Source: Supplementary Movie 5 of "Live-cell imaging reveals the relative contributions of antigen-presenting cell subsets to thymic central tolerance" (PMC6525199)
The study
The authors overlay labelled mouse thymocytes on live thymic slices and use two-photon microscopy to follow their migration, intracellular calcium (a proxy for T-cell receptor signalling) and position relative to antigen-presenting cells in the medulla.

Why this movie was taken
It is a close-up for following single cells. OT-I CD8 single-positive thymocytes, whose receptor recognises an ovalbumin peptide, are in a RIP-OVAhi slice, which expresses secreted ovalbumin as a model tissue-restricted self-antigen. Green is a fluorescent reporter for AIRE+ medullary thymic epithelial cells (mTECs). Thymocytes are coloured by the ratio of the calcium dye Indo1, purple for low and white for high calcium. Lines are thymocyte paths coloured by time, following the colour bar from blue (early) to red (late). Single panel; maximum projection through 40 µm depth, one image every 15 s for about 15 min, with a printed clock. Scale bar 5 µm.

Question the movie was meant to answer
How do an individual thymocyte's movement and calcium level behave over time, and do they bear any relation to its position relative to AIRE+ mTECs?

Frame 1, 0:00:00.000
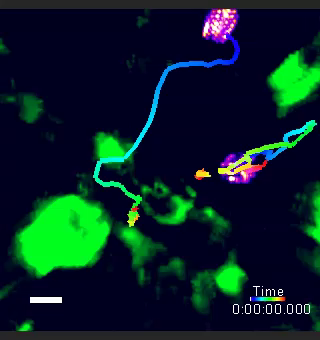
The medulla of the thymus tests newly made T cells against the body's own proteins. AIRE+ mTECs express tissue-restricted antigens, here secreted ovalbumin, and present them on MHC class I; dendritic cells can also acquire the antigen and cross-present it, but they are unlabelled here. CD8 thymocytes normally crawl quickly from one presenting cell to the next. From other work, strong receptor engagement raises cytosolic calcium and stops thymocytes within minutes, an early step toward deletion (PMC3660248). OT-I cells should be able to see this antigen, so the test is whether arrest and calcium rises coincide, and whether they happen at AIRE+ cells.

At the start, two thymocytes are in view, neither clearly touching a bright AIRE+ cell body. The upper one, partly cut off by the edge of the field, has a high Indo1 ratio over almost half of its visible area; the other is mostly low with a few high spots. Thymocytes in the study's ovalbumin-free slices show the same speckle, so scattered high spots alone are not signalling, and one image cannot show whether the upper cell's signal is sustained.

The paths are drawn in advance. The upper cell will travel far, pass one AIRE+ cell, then become confined beside the large AIRE+ mTEC and neighbouring reporter-positive processes. The other will shuttle back and forth. A short late path beside it has no cell yet. Whether calcium rises with the confinement remains to be seen.

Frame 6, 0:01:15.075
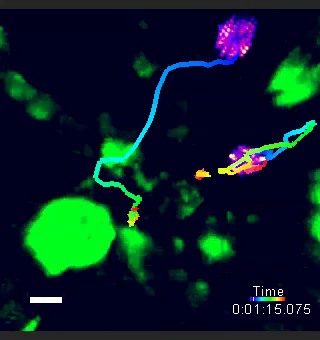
The upper thymocyte's calcium falls toward baseline as it begins to move. Its Indo1 ratio is high for roughly the first 15 s, has started to fall by 0:30 and keeps falling until the cell is mostly low with a few high spots at 1:15. So the opening elevation was probably real, the tail of a signal begun before recording. No bright AIRE+ mTEC touches it, so the source could be an unlabelled presenting cell or an earlier contact. It has moved only about 3 µm, and its long run lies ahead, so release from arrest is plausible but unproven.

The second thymocyte stays near its starting place. Its ratio flares briefly at about 45 s but falls back by the next image, so it shows no sustained signalling.

The large AIRE+ mTEC bodies hold position, while the fine reporter-positive meshwork between them reshapes. One small reporter-positive body shifts about 5–6 µm, far more than its neighbours, perhaps a moving process or a fragment carried by another cell.

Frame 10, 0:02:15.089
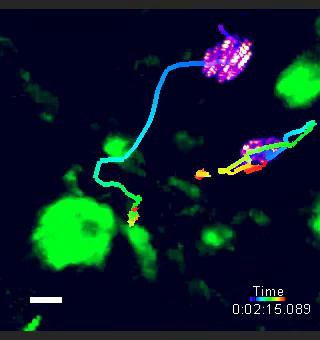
The upper thymocyte's calcium partly recovers while the cell is moving. The rise begins at about 1:30 as a high patch at the rear and spreads until about a third of the cell shows high Indo1 ratio at 2:15, still less than in the opening images, when the cell elongates along its coming route. My earlier reading that falling calcium marked release from arrest is therefore weakened: calcium did not simply stay down once the cell moved. The cell covers about 3–4 µm in this minute, so it is slow but not stopped. No bright AIRE+ mTEC body touches it; the nearest is about a cell diameter away. An unlabelled dendritic cell could be presenting ovalbumin, but so could a process too faint to see, and T cells elsewhere show spontaneous calcium transients without specific antigen (PMC5747518).

The second thymocyte's ratio flares at 1:45 and then falls as it drifts 2–3 µm toward the neighbouring AIRE+ mTEC, again without sustained signalling.

Fine reporter-positive processes fade and reappear within 15–30 s, partly perhaps through focus changes, so faint contacts are uncertain.

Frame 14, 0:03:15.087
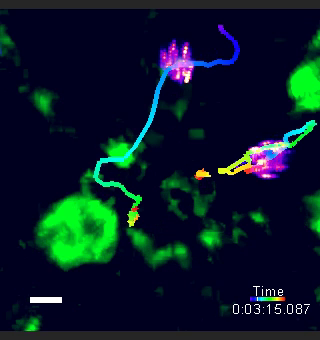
The two thymocytes now differ: the upper one breaks into faster migration, while the other pauses with its calcium rising. The upper cell crawls about 1–2 µm per image until 3:00 with about a third of it at high Indo1 ratio, then advances 3–4 µm in the last 15 s. At 3:15 somewhat fewer high spots remain, mostly toward its rear. The drop is no larger than the changes between earlier images, so one step cannot show that calcium controls the speed. It leaves the nearest AIRE+ mTEC body behind, so if this intermediate ratio is signalling, an unlabelled presenting cell or an earlier contact remains possible.

The second thymocyte shifts only about 1 µm. Its ratio climbs from 2:45 and stays raised through 3:15 as it becomes rounder, its first rise outlasting one image. This could reflect receptor engagement, yet a gap of several micrometres separates it from the neighbouring AIRE+ cell body.

Elsewhere, faint reporter-positive processes form a ring from 2:45, perhaps wrapping an unlabelled cell.

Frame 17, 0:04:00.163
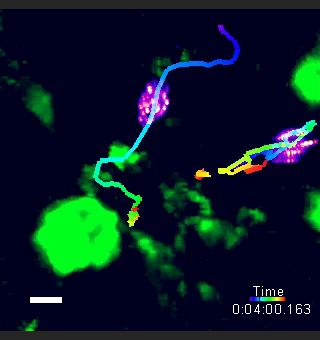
The upper thymocyte migrates at its fastest so far while its calcium stays at an intermediate level, so a partly raised ratio does not stop this cell. It covers about 7 µm in 45 s, roughly 9 µm/min, turning and elongating toward the small AIRE+ mTEC. Its step into 3:45, one of its longest, coincides with large high-ratio Indo1 patches, which shrink by 4:00, so calcium does not have to fall before the cell speeds up. Overall its ratio has barely changed since 1:30, above the low at 1:15 but below the opening images, so this may be weak signalling or only baseline fluctuation. The cell is still about 4 µm short of that AIRE+ body, so neither reading depends on visible contact with it.

The second thymocyte's calcium peaks around 3:30, then falls back partly as the cell speeds up and moves about 4 µm toward the neighbouring AIRE+ mTEC. Here the order does fit slowing during signalling and release afterwards. At 4:00 it extends a thin, high-ratio process but remains a few micrometres from the AIRE+ cell body.

The ring of faint processes has opened, weakening the idea of stable wrapping.

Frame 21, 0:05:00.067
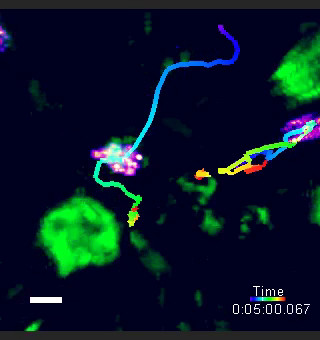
The upper thymocyte reaches the small AIRE+ mTEC, and its calcium rises as they meet, the first time in this movie that a rise coincides with apparent contact. The cell first slows to about 1–2 µm per image while its Indo1 ratio falls to mostly low, so it arrives without a signal in progress. It then speeds up, covering about 4 µm into 4:45, and overlaps the AIRE+ body while still mostly low. By 5:00 it has advanced another 3 µm and stretches across that body with high ratio in much of it, including parts outside the overlap, where reporter light cannot distort the reading. This would fit recognition of ovalbumin on the mTEC, but projection could stack separated cells, and a nearby unlabelled dendritic cell remains possible.

The second thymocyte's calcium rises at 4:30–4:45 and drops by 5:00, about 2 µm from its AIRE+ neighbour.

Several AIRE+ bodies dim and look mottled together, more likely from a depth shift than reporter loss.

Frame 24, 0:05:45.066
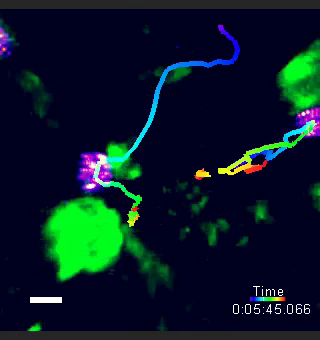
The upper thymocyte crosses the small AIRE+ mTEC without stopping, and its calcium falls as it goes. It moves about 4 µm in 45 s, just under 2 µm per image, slower than its approach but not an arrest. High Indo1 ratio persists at 5:15, mostly where the two overlap and reporter light could inflate it. By 5:30 the leading half, clear of the overlap, is largely low with scattered high spots, and by 5:45 the cell has rounded up, still touching the mTEC's flank. So the contact-associated rise was short and did not arrest it, perhaps because the engagement was too brief or weak. One high patch remains on the side facing the large AIRE+ mTEC, less than 1 µm away, too small to call a new signal.

The second thymocyte closes its gap and appears to touch its AIRE+ neighbour from 5:30–5:45. High ratio appears mainly on the facing side, then shrinks by 5:45. This resembles local recognition, but its earlier flares came without visible contact.

The large AIRE+ mTEC brightens again, supporting a depth shift behind the earlier dimming.

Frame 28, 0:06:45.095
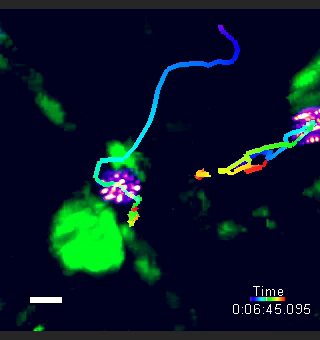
The upper thymocyte is now passing between two AIRE+ mTECs with its calcium fluctuating, slightly slower than before but not yet confined. It creeps 1–2 µm per image, sliding along the small mTEC's flank and meeting the edge of the large one from about 6:00. Its Indo1 ratio rises sharply at 6:00, so the fall I reported at 5:45 was a dip. Much of the cell drops low by 6:30, then high spots multiply by 6:45, mostly in the half facing the large mTEC. Recognition there is plausible, but touching both mTECs has so far neither stopped the cell nor held its calcium up, and calcium spreads quickly through cytosol, so noisy spots cannot locate a synapse.

The second thymocyte, partly out of view, shifts less than about 1 µm beside its AIRE+ neighbour. The part in view fluctuates, high at 6:15 and 6:45 and lower at 6:30, so it pairs a pause and apparent contact with intermittent rather than steady calcium.

A third thymocyte, only glimpsed at the field's edge, shows high ratio at 6:00 and 6:30 without touching a bright AIRE+ body in view, then leaves.

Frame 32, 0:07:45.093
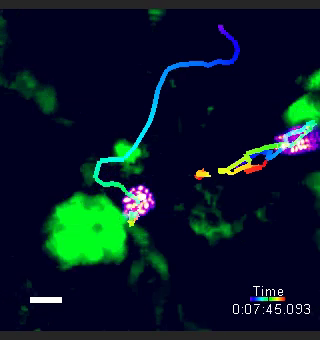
The upper thymocyte now stops beside the large AIRE+ mTEC, and its calcium jumps as the two come into visible contact. It slides about 3 µm along the mTEC's flank until 7:15, leaving the small AIRE+ cell while its Indo1 ratio falls to mostly low. From 7:15 it shifts less than about 1 µm per image and stays round, but at 7:15–7:30 a gap of about half a micrometre still separates it from the mTEC body and its ratio stays mostly low. By 7:45 that gap has closed, and high spots fill the cell, including the side away from the mTEC, where reporter light cannot explain them. So the stop came before the calcium rise, while the rise matches the closing contact within one image. This fits receptor engagement on the mTEC, with adhesion or a process too thin to see holding the cell first; 15 s sampling could miss an earlier trigger, and an unlabelled dendritic cell here is still possible.

The second thymocyte's calcium peaks at 7:15 beside its AIRE+ neighbour. It then elongates and creeps about 2 µm along that cell's edge with its ratio only partly lowered, so raised calcium again does not enforce a full stop.

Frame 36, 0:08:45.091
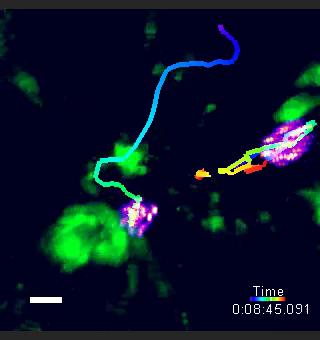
The upper thymocyte is now held at the large AIRE+ mTEC, and it stays there even as its calcium starts to fall. It elongates briefly along the mTEC's flank at 8:00, then rounds up again. Its roughly 2–3 µm displacement over the minute partly matches a shift of the mTEC itself, so it moves little relative to its partner. High Indo1 ratio fills much of the cell through 8:15, its most sustained signal at a visible AIRE+ contact, then gives way to lower values from 8:30. Continued receptor engagement with oscillating calcium would fit; so would adhesion outlasting the signal.

The second thymocyte remains beside its AIRE+ neighbour, drifting about 2 µm. Its ratio dips at 8:15, then recovers in streaks as it spreads and elongates by 8:45, again combining raised calcium with shape change rather than full arrest.

The large mTEC's interior looks hollow and dimmer, probably from a depth shift rather than reporter loss.

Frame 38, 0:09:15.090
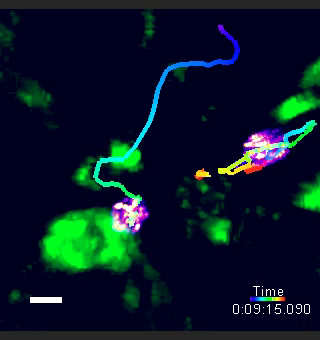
The upper thymocyte stays held at the large AIRE+ mTEC as its calcium climbs again, so the fall after 8:30 looks like one trough of an oscillating signal rather than its end. High Indo1 ratio spreads through much of the rounded cell by 9:00 and persists at 9:15, including the side away from the mTEC. The cell shifts only about 1–1.5 µm, settling further onto the mTEC's edge. Repeated rises during a held contact fit continued or renewed receptor engagement, probably with ovalbumin on this mTEC, though an unlabelled dendritic cell remains possible.

The second thymocyte does the opposite: it breaks from its AIRE+ neighbour, moving about 3–4 µm in 30 s and opening a gap of 1–2 µm. Its ratio drops across much of the cell at 9:00, then high patches return by 9:15, strongest in the leading half. Losing visible contact therefore does not silence its calcium, which could reflect lingering signalling or another, unlabelled presenting cell ahead.

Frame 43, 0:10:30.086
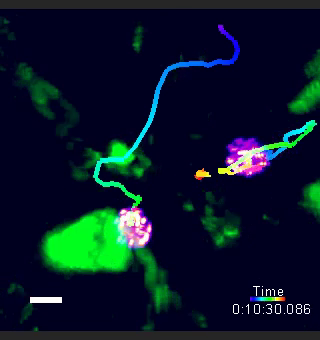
The upper thymocyte remains held at the large AIRE+ mTEC and its calcium settles at a high level, its longest pairing of arrest, contact and signalling so far. The Indo1 ratio dips partly at 9:30, recovers unevenly by 10:00, and fills most of the cell by 10:15–10:30, including the side away from the mTEC. The cell slides only about 2 µm along the mTEC's edge, flattening against it at 10:00 before rounding up again. The broader overlap from 9:45 suggests a wider contact, although the mTEC brightens then too, so part of this could be a depth shift. Renewed receptor engagement with ovalbumin is the likeliest driver; unlabelled dendritic cells remain unexcluded.

The second thymocyte creeps about 3 µm in small, partly reversing steps, and its AIRE+ neighbour is now several micrometres away. Its ratio falls by 9:45, recovers at 10:00, and at 10:30 is high in only about half the cell. Signalling more than a minute after visible contact ended makes simple carry-over less likely, perhaps pointing to an unseen presenting cell.

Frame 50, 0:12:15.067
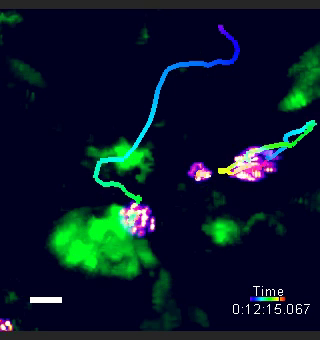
The upper thymocyte stays held at the large AIRE+ mTEC with its calcium still high, extending its pairing of arrest, contact and signalling to almost two more minutes. It shifts only about 1–2 µm along the mTEC's edge, and high Indo1 ratio persists through partial fluctuations, including on the side away from the mTEC. This favours continuing or repeatedly renewed receptor engagement, though an unlabelled dendritic cell still cannot be excluded.

The second thymocyte remains motile despite raised calcium. It stretches to about 12 µm at 10:45, advances as a more compact cell by 11:00, then elongates and narrows to a neck near its tip at 11:45 before its main body retreats, about 4–5 µm by 12:15. From 12:00 a small high-ratio piece, a little under 4 µm across, sits apart at its farthest point. The cell has probably left an anchored process or fragment behind; a tether too thin to detect, or an overlapping second cell, could look the same. The short late path I expected a cell to fill appears to track this piece. No bright AIRE+ body touches it.

Another thymocyte with high ratio is glimpsed at the edge of the field from 11:30, too little of it to follow.

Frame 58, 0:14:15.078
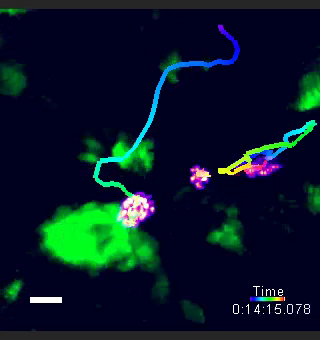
The upper thymocyte remains held at the large AIRE+ mTEC with its calcium high, so arrest and near-continuous signalling have now coincided for about four minutes. It shifts only about 1.5 µm along the mTEC's edge and stays rounded. Its Indo1 ratio fluctuates but never returns to baseline, peaks near 13:45, and at 14:15 is again high over much of the cell, including the side away from the mTEC. Compared with its unbroken crawl across the small mTEC, this is probably sustained ovalbumin recognition, though whether deletion follows cannot be seen.

The second thymocyte stays within 1–2 µm while its ratio, low at 12:30 and high again at 13:00–13:15, falls to mostly low or intermediate values. Its visible body shrinks to a thin profile, smallest at 13:45, perhaps by flattening or leaving the imaged depth. The detached piece, 3–4 µm across, moves only about 1 µm and keeps a moderately raised ratio as the main body's falls. That divergence weakens my tether idea and favours a sealed fragment or part of another cell.

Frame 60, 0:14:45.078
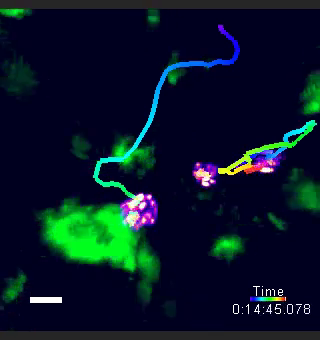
The upper thymocyte is still held at the large AIRE+ mTEC, but its calcium begins to dip. Its Indo1 ratio is high over much of the cell through 14:30. By 14:45 much of the half facing away from the mTEC is low, and part of the remaining high signal overlaps reporter light, which could inflate it. The cell shifts less than 1 µm and stays rounded, so arrest again outlasts a partial fall, as in earlier troughs. One image cannot show whether engagement is ending.

The second thymocyte's calcium rises partly at 14:30 and is still at about that level at 14:45, without visible AIRE+ contact. Its body remains small, so it has not regained its earlier profile. The detached piece, about 4 µm across, changes outline, and its ratio is high at 14:30 and somewhat lower at 14:45. It cannot be told apart here as a fragment or part of another cell.

Overall, the longest signal accompanies arrest at an AIRE+ mTEC, but weaker or briefer calcium rises also occur in moving cells and away from visible AIRE+ contacts, where unlabelled cells may present antigen.

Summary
Medullary presenting cells display self-antigens, here ovalbumin, to crawling CD8 thymocytes. Receptor engagement raises thymocyte calcium and, from other work, stops the cell (PMC3660248). The upper thymocyte opened with high calcium, fell to a low by 1:15, then migrated at intermediate calcium (1:30–4:00), reaching about 9 µm/min before any visible AIRE+ contact, and was mostly low by 4:30. It met a small AIRE+ mTEC at 4:45, showed a short calcium rise at 5:00, and crawled on without stopping, leaving that cell's flank by about 7:00. It touched the edge of a large AIRE+ mTEC from about 6:00, stopped beside it at 7:15 with mostly low calcium and a narrow gap, and by 7:45 the gap had closed and calcium had jumped. It then stayed held to the end. Calcium fluctuated at first, was mostly high from about 10:15, and dipped partly at 14:45. The second thymocyte shuttled: it flared without visible contact, stayed at its AIRE+ neighbour from about 5:30 to 8:45 with fluctuating calcium, then left and kept signalling while moving. A small separate piece with raised calcium appeared from 12:00.

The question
The movie answers the question partly. In the upper cell, movement, calcium and AIRE+ contact do line up: while held at the large mTEC (7:45–14:45; clear at 10:30) it drifted at about 2.5 µm/min, against 7–8 µm/min at 1:30–4:00, and about twice as much of it showed the highest ratio. The link is loose. The cell moved fast at intermediate calcium (3:45–4:00), stopped before calcium rose (7:15–7:45), and crossed the small mTEC without arrest (5:00–5:45). The second cell signalled both beside its AIRE+ neighbour (7:15) and away from it (10:30). AIRE+ contact can therefore accompany the strongest signalling, but visible contact is not required for every rise. Two main cells, noisy ratios, projection through depth and unlabelled dendritic cells prevent identifying the presenter.

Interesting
First, the upper thymocyte stopped about half a minute before its calcium jumped, and the jump came with the first image showing the gap to the large mTEC closed. Adhesion, chemokine cues or a thin unseen contact may hold the cell until receptors engage. Confidence is low to moderate: this is one event, the gap is under a micrometre in projection, and 15 s sampling could miss an earlier trigger. Faster imaging with integrin (LFA-1) blockade, and slices lacking ovalbumin, would test it.

Second, the same cell touched the small mTEC for about two minutes while still crawling but was held at the large one for at least seven. The mTECs may differ in peptide–MHC, or earlier signalling may have primed the cell. The difference in behaviour is clear, its cause a guess. Comparing many contacts with antigen-presentation reporters, with and without MHC class I on mTECs, would help.

Third, the second cell kept showing raised calcium more than a minute after leaving its AIRE+ neighbour, perhaps through an unseen dendritic cell, lingering signals, or the spontaneous calcium transients T cells show without specific antigen (PMC5747518). The signal is fairly sure, the source is not. Dendritic cells could be labelled or depleted, and the depth stack examined for contacts.

